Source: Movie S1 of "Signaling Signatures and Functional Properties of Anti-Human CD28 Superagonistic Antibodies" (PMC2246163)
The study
The authors stimulate freshly isolated T cells from human blood in vitro with antibodies against CD28 (superagonistic ones, ANC28.1 and TGN1412, or conventional ones) or against CD3, and compare intracellular calcium, signalling and cytokine production.

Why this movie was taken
It is one of two live video-microscopy recordings made to check flow cytometry calcium measurements by imaging individual cells. Human T cells are loaded with Fura2, a calcium-sensitive dye, and shown in pseudocolour. No colour key is given; blue is probably lower and yellow higher calcium. The movie has no descriptive caption, so the stimulus is unsure: ANC28.1 is likely, but the CD3 antibody is possible. The time of antibody or crosslinker addition is not stated. Single panel; the printed clock runs from 0.0 to 156.5 min over 194 frames (about 0.8 min per frame if evenly spaced). Scale bar 20 µm.

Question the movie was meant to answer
Does intracellular calcium in individual T cells change during the recording, and if so when, in which cells and with what time course?

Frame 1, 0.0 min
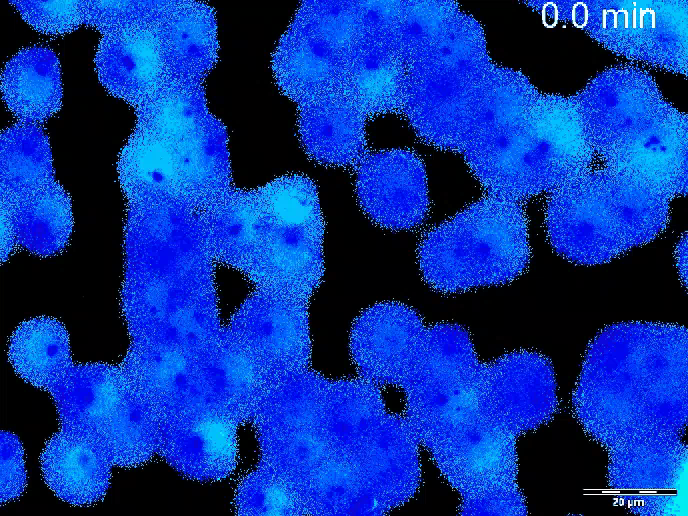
These are human blood T cells, which hold cytosolic calcium near 100 nM at rest by pumping it out of the cell and into the endoplasmic reticulum. When the T cell receptor is engaged, PLCγ1 generates IP3, which empties the ER store. STIM1 senses the loss and opens Orai1 channels in the plasma membrane, and the sustained calcium entry activates calcineurin, sending NFAT to the nucleus to help switch on cytokine genes such as IL-2. Conventional CD28 antibodies mainly support this signal, whereas superagonists can activate T cells without separate receptor engagement. Fura2 should show whether each cell answers at once, after a delay, or in repeated spikes; whether the stimulus here is ANC28.1 or anti-CD3 is uncertain.

At the start most cells appear to be near resting calcium, since Fura2 reads low across nearly the whole population. A few cells read moderately higher, probably through modest differences in resting calcium or dye handling, or an early response if antibody is already present. The cells lie in crowded chains and clusters with a few nearly alone; their merged outlines and widths well above the usual 7 µm or so probably reflect out-of-focus light, so they do not demonstrate tight contacts or blast enlargement. Small low-signal spots inside cells may be organelles or uneven dye, rather than true calcium microdomains.

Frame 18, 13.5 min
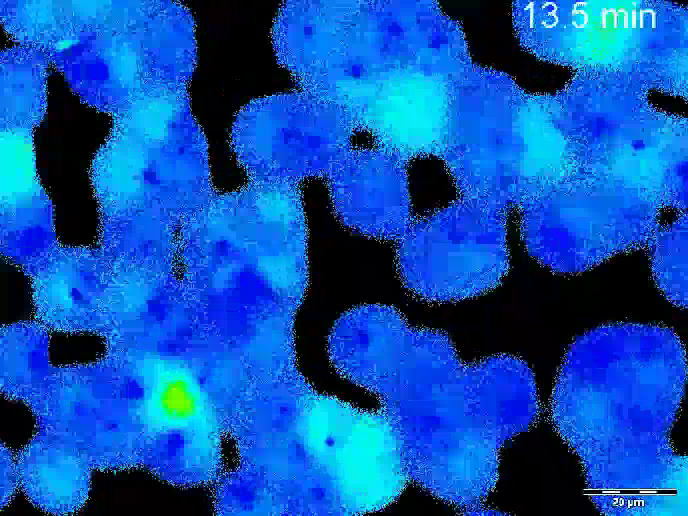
A minority of T cells have now raised their cytosolic calcium, one by one, while most neighbours stay low. One cell in the lower-left cluster begins climbing by 1 min, is already near the top of the scale at 3.5 min, peaks again at 6.5-7.5 and stays well elevated at 13.5; its lower reading at 9.5 min coincides with blur. A cell in the upper-central cluster rises between about 2.5 and 7.5 min, then partly declines. A lower-central pair is low at 4.5 min but raised by 7.5. The cell at the left margin fires two brief spikes, at 4.5 and 6.5 min, reading low between them at 5.5, stays partly raised to 9.5 and is low by 10.5-12.5, so it is probably oscillating with a period near 2 min.

Elevations lasting minutes probably need Orai1 entry after store release, because released calcium alone is normally pumped away sooner. The two-minute repeats instead suggest stores that empty and refill. The staggered onsets probably reflect when each cell's receptor signalling crosses threshold; no wave spreads through touching cells. The slight rise elsewhere could be weak signalling or dye drift. Without the time of antibody addition, spontaneous activity remains possible.

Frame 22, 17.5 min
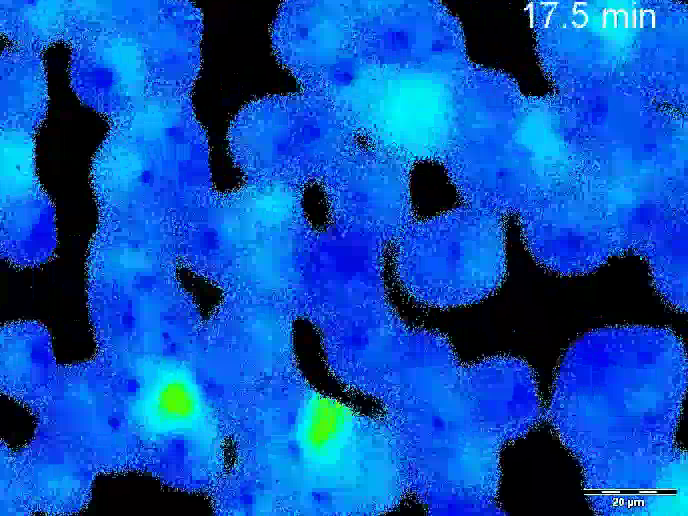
Individual T cells are now following different calcium courses: one holds a plateau while others fall and rise again. The lower-left cell stays high throughout, consistent with continuing Orai1 entry. The left-margin cell surges at 14.5-15.5 min and falls by 16.5 min, about 8 min after its paired spikes, strengthening the case for repeated firing in bursts. The lower-central pair declines until 15.5 min, then its upper-left part jumps within one minute and stays high, probably one cell firing alone. Such cycles could come from store release and refilling with feedback on Orai1. In other T-cell studies oscillations often repeat every 1-2 min, so one-minute sampling could miss faster spikes.

Meanwhile, a low-calcium cell leaves the central-left cluster, crosses the gap and meets the cells opposite, moving roughly 20 µm in 3-4 min, plausible for crawling. Sustained high calcium is known to stop T-cell migration, and the plateau cell does stay put, but many low-calcium cells do too. Most of the population remains low.

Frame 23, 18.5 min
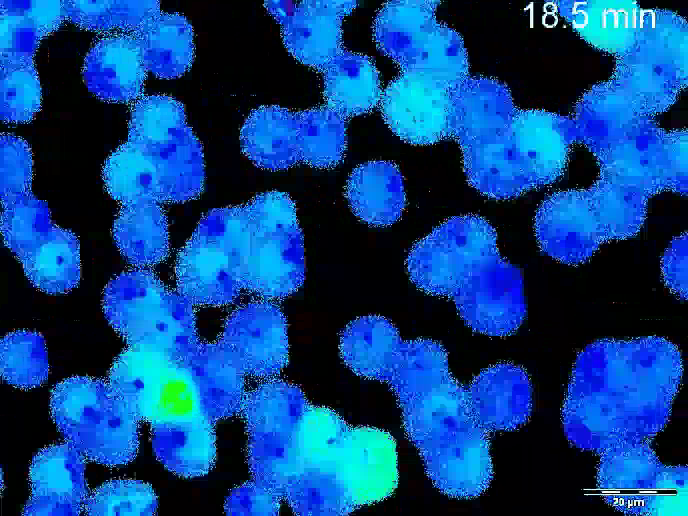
Most T cells remain at low calcium, with no synchronous rise across the population. The abrupt separation of the sheet into round cells within a minute is best explained by refocusing. Several bright cells keep their positions, and mass detachment or shrinkage would be unlikely to happen so quickly. This supports the earlier suspicion that blur exaggerated cell size and contact. Many clusters do persist, but some cells are clearly separate, so the earlier remark about no wave passing through "touching cells" was too strong.

The lower-left cell still holds its plateau, consistent with continued Orai1 entry. In the lower-central pair, the upper-left cell now reads lower while its right-hand neighbour reads higher, perhaps because the two are cycling independently, though less mixing of their blurred signals could contribute. The left-margin cell also reads low, but the focus change makes its decline uncertain. The focus change might reflect disturbance during reagent addition, but nothing here establishes that, and no immediate shared calcium response follows.

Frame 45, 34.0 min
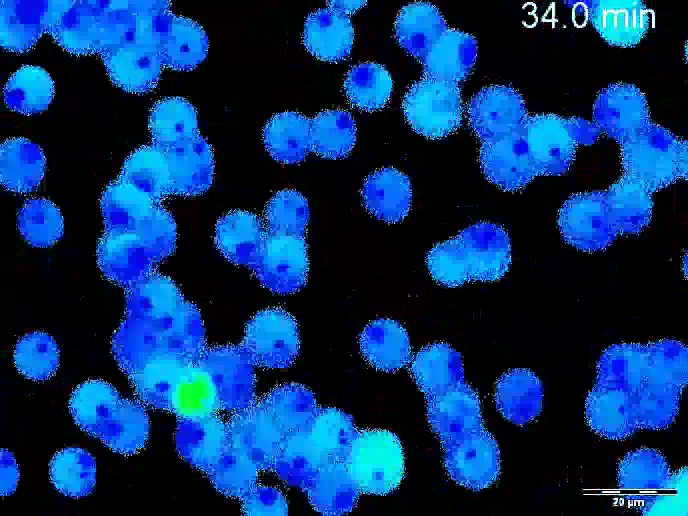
Calcium signalling stays confined to a few T cells, which follow separate courses. The lower-left cell stays raised throughout, dipping at 25.5-26.5 min and back near the top of the scale at 28-30.5. This fits continuing Orai1 entry whose strength varies as entry, pumping and mitochondrial uptake shift. Its milder reading at 34 min coincides with a sharper focus, but it was already falling at 33.

In the lower-central pair, the upper-left cell is low at 22.5 min, surges by 23.5, surges again near 26-27 and subsides by 30. Its partner fires its own brief spikes at 25.5 and 33 min, each low again within a minute or so. Two touching cells firing out of step supports independent cycling. A cell at the upper-right edge is high at 26-28 min and partly declines, and a left-margin cell, probably the one seen earlier, is raised at 30 min but low by 34.

A low-calcium cell leaves the central-left cluster and crosses to the central-right pair at 22.5-26.5 min, roughly 10 µm/min. That is plausible for crawling, but it heads the same way as the earlier crossing cell, so gentle fluid flow could be helping. Most cells remain low, so no population-wide response has appeared.

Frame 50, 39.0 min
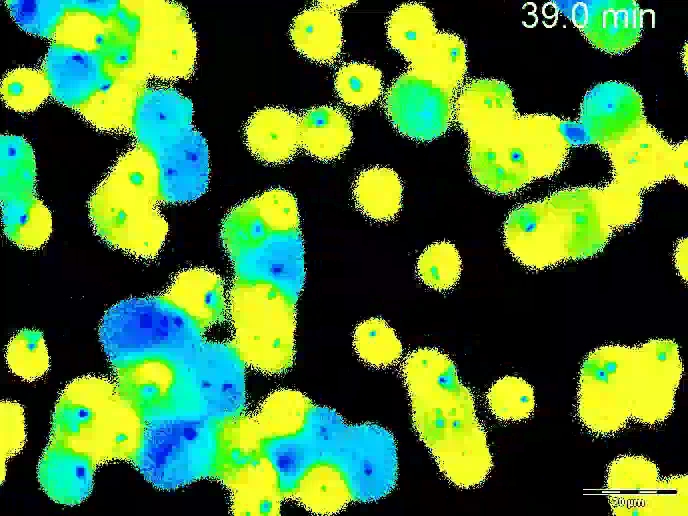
Most T cells have now raised their calcium almost together, the first population-wide response. One lower-left cell rises by 37 min, scattered cells follow at 38 min, and most read high by 39 min. Isolated cells respond along with clustered ones and the first responders are far apart, so a shared stimulus is more likely than a signal passing between cells. Antibody or crosslinker probably took effect shortly before this, making the earlier spikes and plateaus largely background activity. Such a rapid rise would fit IP3-driven store release followed by Orai1 entry, but an added ionophore could look similar.

A minority stays low, including cells in the lower-left cluster and a pair in the upper-left chain, beside high neighbours; a focus shift would not explain this. They may respond later, bind less antibody or belong to a less responsive subset. The former plateau cell had faded by 37-38 min, before the surge. Many responders may be at the top of the scale, hiding differences in peak calcium.

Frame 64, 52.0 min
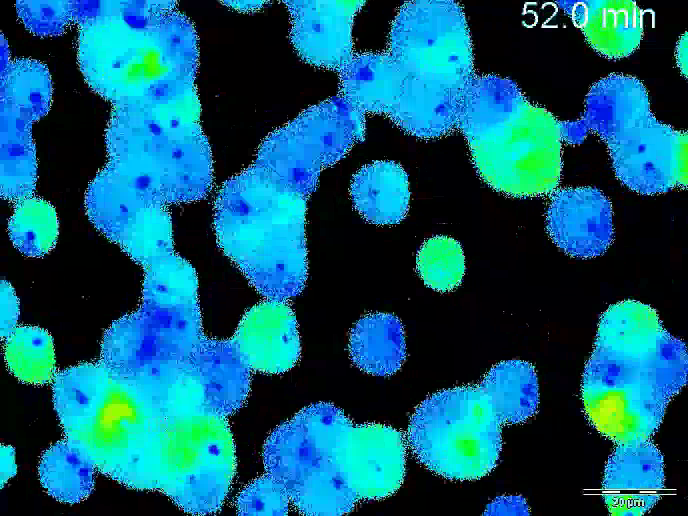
Most T cells now bring their calcium down from the shared surge, but many do not return to where they began. The population reading halves by 41 min, falls further until about 44, then levels off above the pre-surge level and holds there to 52. By then about a third of the cell area still exceeds a reading that only 5% exceeded before the surge. Some cells, including the round one left of the lower-right pair, do return fully, so this is not simply a uniform shift in background. A fast burst followed by a lower, lasting elevation in many cells fits store release, cleared by pumps, with modest continuing Orai1 entry. It weakens the ionophore explanation, since an ionophore would usually keep calcium high in every cell.

Individual signals ride on this. An isolated cell right of centre is near the top of the scale at 45 min and declines only slowly to 52. In the upper-right chain, one cell is high at 44 min, lower by 48 and high again at 50.5, while the upper cell of the right-hand cluster peaks at 50.5 and falls by 52. These staggered spikes show cell-by-cell cycling has returned.

A low cell parts from the right-hand pair by 47-48 min. A thin, low-signal fragment sweeps straight across the field the same way at roughly 8-15 µm/min, so fluid may be carrying loosely attached cells, and movement here need not be crawling.

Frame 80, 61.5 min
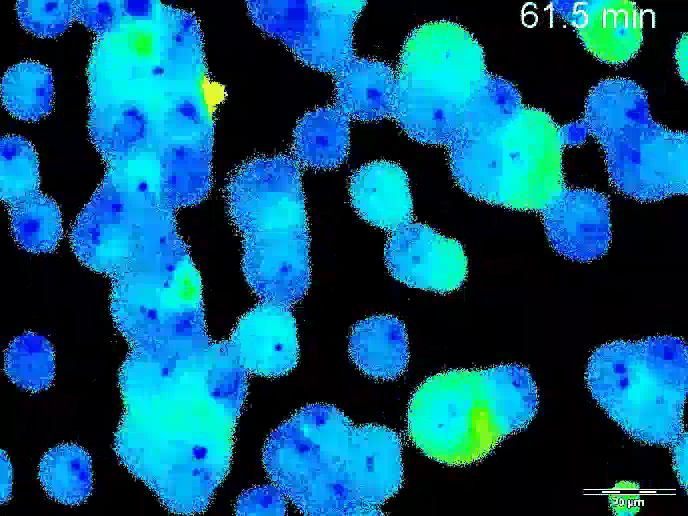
Individual T cells now fire short calcium spikes at different times, and many remain a little above their pre-surge level, strengthening the view that asynchronous cycling followed the shared surge. A round central cell and one in the left-hand chain jump between 52 and 53.5 min. The central cell falls within a minute; the chain cell falls by 55 and fires again, just as strongly, at 56.5-57, so its stores probably refilled in about 3 min. The smaller cell of the lower-right pair spikes weakly at 54.5, drops back, then fires strongly at 56-56.5 and is low by 57.5, while its larger partner stays partly raised to 61.5.

Such pulses fit repeated store release, with Orai1 entry probably setting how long each lasts. Neighbours do not follow in sequence, so each cell probably reaches threshold alone. Clearly raised readings cover roughly 5-13% of the cell area now, against about 1-3% before the surge, so signalling is stronger overall and stimulation probably persists.

The isolated cell right of centre holds its elevation to 58.5 min, with an extra pulse at 53, supporting sustained entry. It reads lower by 61.5, when a low-calcium cell lies against it. A tiny, strongly signalling body enters at the left margin near 59 min, and probably the same one is on the upper-left cluster by 61.5. Covering some 40 µm in about 2.5 min is fast for crawling and suits a dying fragment or small cell carried by fluid.

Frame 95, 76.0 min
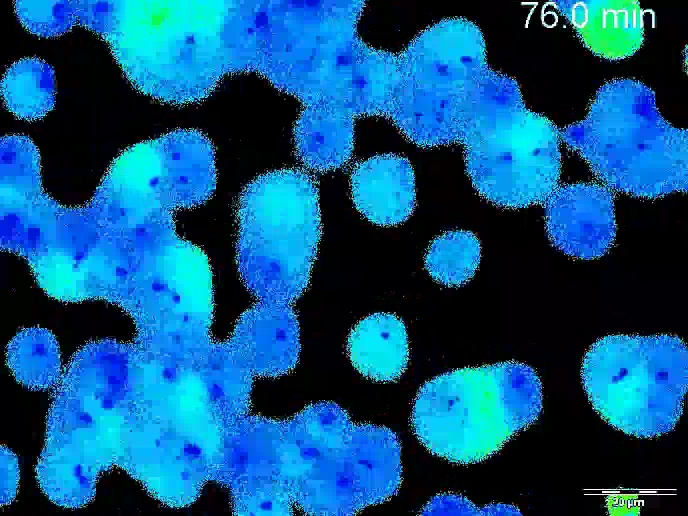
T cells keep spiking independently while others change place, and no second shared surge occurs. In the left-hand chain, calcium peaks at 62.5 min, falls, and peaks again slightly higher in the chain at 66.5, from one cell firing twice or two neighbours in turn; the second signal fades over the next 8-10 min. That slow decline probably reflects Orai1 entry outlasting store release. In the upper-right chain, a cell stays high to 66.5 min, then subsides and is briefly raised again near 73. By 76 min most cells read low, though still slightly above the level before the shared surge.

The low-calcium cell beside the isolated cell right of centre joins the lower side of the upper-right chain by 63.5-64.5 min. A different, moderately raised cell leaves the lower-left cluster near 62.5, passes the lower-right pair and reaches the far-right pair by 68.5, averaging about 14 µm/min. It is raised before it meets either pair, so contact does not explain its signal. In other work, human T cells slowed from about 10 to 6 µm/min when calcium was raised, and fast cells always had baseline calcium (PMC5747518). Its speed therefore suggests that fluid carries it, rather than crawling alone. The upper-left cluster also splits, while low-calcium cells bridge gaps farther down by 76 min.

The tiny high-reading body travels the same way along the upper chain until 71.5 min, averaging about 8 µm/min in stops and jumps. This resembles loosely attached debris or a small cell repeatedly caught and released.

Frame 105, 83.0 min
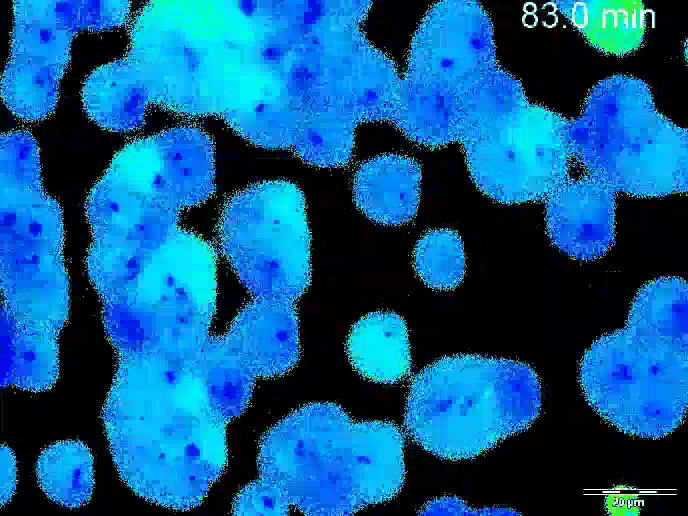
T cells keep firing separate calcium pulses while others move between clusters, with no second shared surge. The lower-right pair is already high at 76 min, stays so to 79 and is low by 81.5. The isolated cell right of centre fires alone at 77. The far-right pair peaks at 78-79, and a cell in the upper-right chain follows at 79-80.5. A cell in the left-hand chain peaks at 78-79 and fades slowly, as if Orai1 entry were tapering off.

A low-calcium cell passes from the lower-central cells, past the lower-right pair, to the far-right pair between 78 and 83 min, at roughly 14 µm/min. It repeats the path and speed of the raised cell before it, so carriage by slow fluid flow is as likely as crawling. Both pairs were high before it reached them and low once it had arrived or passed, and it stays low itself, so there is no sign that contact triggers a signal.

At 81.5-82 min a raised cell bridges the left-hand chain and upper cluster; the bridge is gone by 83, while the cluster's near side reads higher. If that cell crossed, it moved with moderately raised calcium and in a different direction from the others, but blurred overlap makes this uncertain.

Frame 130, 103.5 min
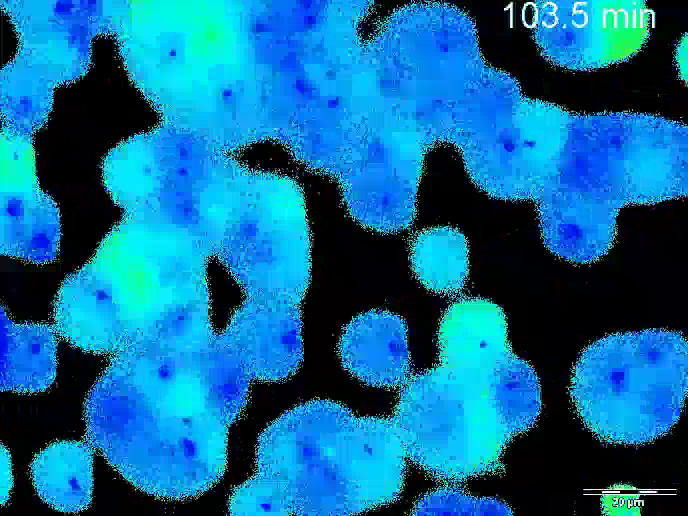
Individual T cells keep cycling calcium, with no second shared surge. The lower-right pair's larger cell, low at 83 min, is high by 85, subsides by 96 and rises again at 99.5. Such recurrence fits repeated store release and refilling, with Orai1 entry prolonging each pulse. A left-margin cell is low at 96 min, jumps to the strongest reading of this interval at 99.5 and is already falling at 103.5. In the left-hand chain, calcium stays raised more broadly from 91 min, with shifting peaks, as if several cells have sustained entry.

Low-calcium cells probably move from the left margin into that chain between 85 and 91 min. Two more cells then pass the isolated cell left of the lower-right pair. The first, low in calcium, goes by at 97-99.5 and reaches the far-right pair by 101.5, at about 14 µm/min. The second, moderately raised, arrives from the lower-central cluster at 98.5-99.5 and sits atop the pair by 103.5, at about 9 µm/min, while the isolated cell, itself raised until about 100.5, reads low by 101.5. The most direct reading is that the isolated cell stayed and its signal ended, although their identities could have swapped when they merged. Low and raised cells travel the same route in the same direction, so slow flow may carry both, and the raised cell's movement does not show that calcium failed to stop crawling.

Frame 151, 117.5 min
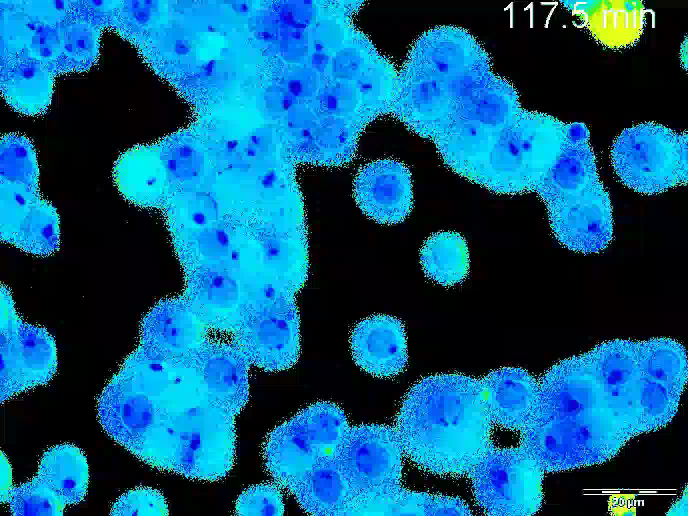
The T cells still cycle calcium independently, without a second shared surge, but two cells at the right-hand margins have stayed partly raised since about 45-48 min. The lower one rises further from about 112 min. Both appear near the top of the scale only at 117.5, exactly when focus sharpens, so that last jump may be less blur diluting their signal, not new entry. An elevation lasting more than an hour could be strong Orai1 entry, but failing calcium extrusion in a dying cell is an alternative.

The left-margin spike is over by 106.5 min. In the left-hand chain, the peak shifts from upper cells at 106.5 to lower ones by 109.5-113, then is gone by 117.5; cells firing in turn or one raised cell moving could explain it. Below the lower-right pair, a raised cell enters near 111.5 min and travels along the pair's lower side, keeping its high reading to 116.5, at about 7 µm/min; by 117.5 no cell there is clearly high.

The raised cell atop that pair leaves after 104.5 min, passes under the upper-right chain at 105.5-106.5 and exits the field by about 107.5, at 15-19 µm/min. In other work fast human T cells had baseline calcium and raised ones slowed (PMC5747518). Since cells of this period mostly move the same way, slow flow carrying a loosely attached cell is likelier than fast crawling at raised calcium. Sharper focus at 117.5 explains many newly distinct cells, so apparent cluster dispersal is uncertain.

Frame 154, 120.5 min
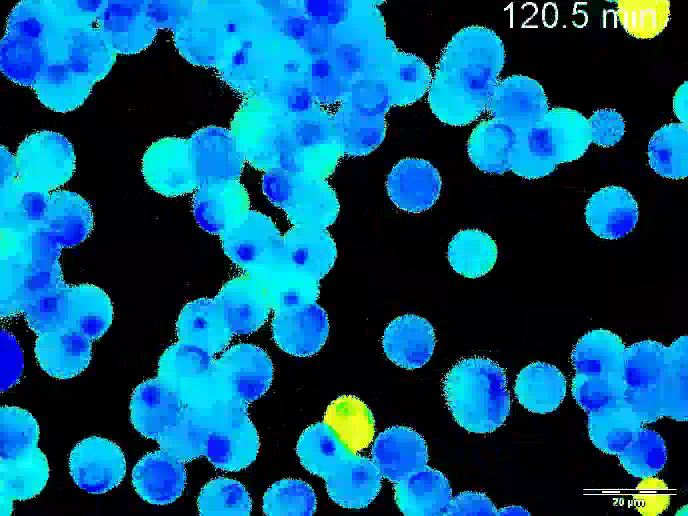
One T cell in the lower-central cluster now abruptly raises its calcium: low at 118.5 min, intermediate at 119.5 and near the top of the scale by 120.5. A climb of about two minutes fits store release followed by Orai1 opening, though whether it will hold is not yet known. The cells pressed against it stay low, with a sharp boundary, so the calcium signal does not spread to them. A small high spot at that junction at 117.5-118.5 min may be local calcium or only a ratio artefact. Another cell, in the upper part of the left-hand chain, is raised at 119.5 and already lower at 120.5, so cells still fire independently.

The two margin cells remain near maximum and keep their positions once the whole field's shift is allowed for, which leaves sustained entry and failing extrusion equally possible.

A low-calcium cell probably leaves the upper-right chain for the far-right cell by 118.5 min. Sharper focus accounts for much of the rounding and apparent separation elsewhere.

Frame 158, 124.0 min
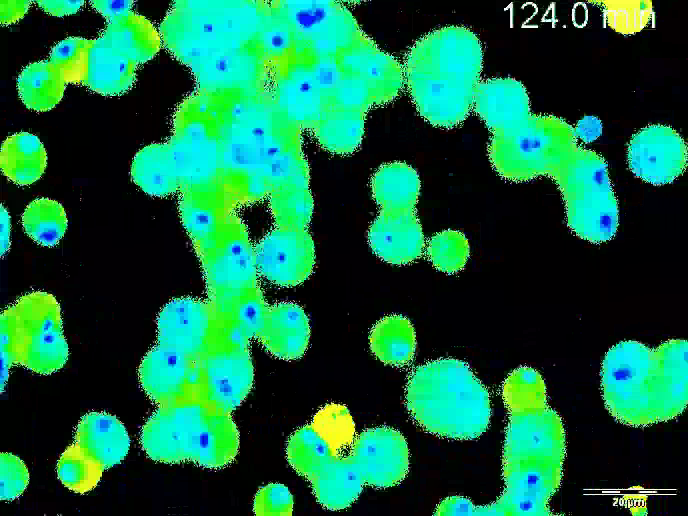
Nearly all T cells now raise calcium together, the second population-wide response after more than 80 min of asynchronous spiking. Most read low at 123.0 min and clearly higher at 124.0, whether isolated or clustered. This favours a shared stimulus, perhaps added reagent, over relay between cells. IP3-driven store release and Orai1 entry would fit, as would an added ionophore; whether the rise holds should help separate them. Unlike in the first surge, few cells are left out, apart from a tiny body beside the upper-right chain. A step this uniform could also include a change in background fluorescence, which would inflate the ratio.

The responsive lower-central cell was already high and stays so, now a plateau of over 3 min, consistent with sustained entry. Just before the surge, a cell probably leaves the upper-right chain and reaches the isolated central cell by 122.5 min, crawling at roughly 8-10 µm/min with part of it mildly raised.

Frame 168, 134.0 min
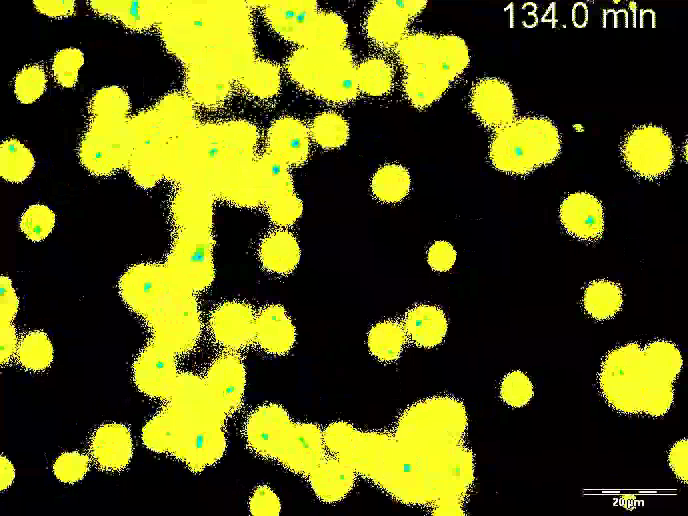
Essentially every T cell now reads at the top of the Fura2 scale and stays there, unlike the first surge, which began fading within about two minutes. The intermediate step at 124 min becomes near-maximal by 126 and holds to 134 without visible cycling, though saturation would hide peaks and slow decline. Only the tiny body lags, intermediate at 126 and high by 127. Such uniform, lasting elevation favours calcium entry that bypasses each cell's signalling threshold, such as through an added ionophore. Strong Orai1-driven plateaus remain possible.

Crawling continues, however. One cell leaves the central pair and reaches the left cluster by 129 min, at roughly 7 µm/min. Another leaves the upper-right chain, passes the small isolated cell and arrives beside a second by 134, at about 5 µm/min. Ionophore-level calcium usually arrests T cells, so true calcium may be lower than the ratio suggests, leaving a background or dye artefact open. The smaller cell outlines could likewise reflect dimming dye, rather than real shrinkage.

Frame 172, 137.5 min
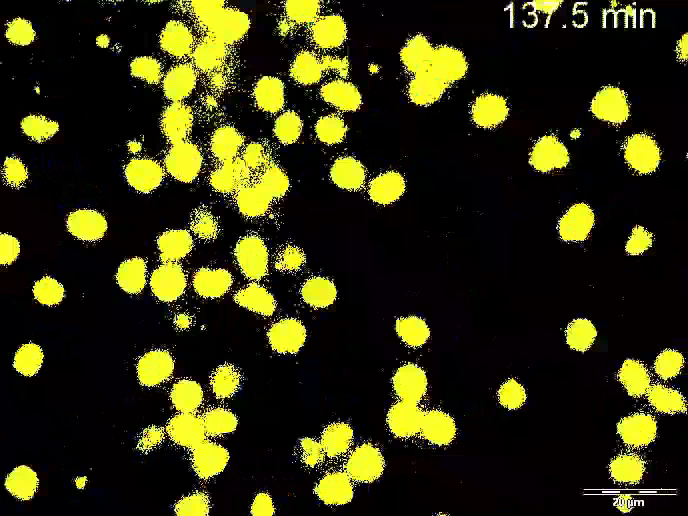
T cells keep crawling while Fura2 stays at the top of its scale, with no fall or cycling visible. From 134 to 137 min, the right cell of the central lower pair leaves its partner at roughly 5-6 µm/min, cells peel away from the lower cluster, and the left-hand chain breaks near its middle. Movers since 124 min have no common direction, and the cell leaving the pair had come from the opposite way, as crawling would give and flow would not. Ionophore-level calcium usually arrests T cells, so this further weakens the ionophore reading of the second surge.

Then, within half a minute, blurred clusters resolve into round cells. Refocusing or dimmer dye could explain the smaller outlines, but several isolated cells also vanish or appear elsewhere, too fast for crawling. Fluid movement, perhaps from reagent addition, probably dislodged loosely attached cells, while others, including the upper three-cell cluster, stayed put. Faint, speckled cells may be losing dye or lie out of focus.

The low spots that travelled with cells have dwindled since 124 min, from about 5% of the cell area to well under 1%, and the last vanish at this step. Detector saturation in bright regions that ends as the dye dims would explain this, but dye-poor organelles whose reading reaches the top of the scale would fade too, so their nature stays open.

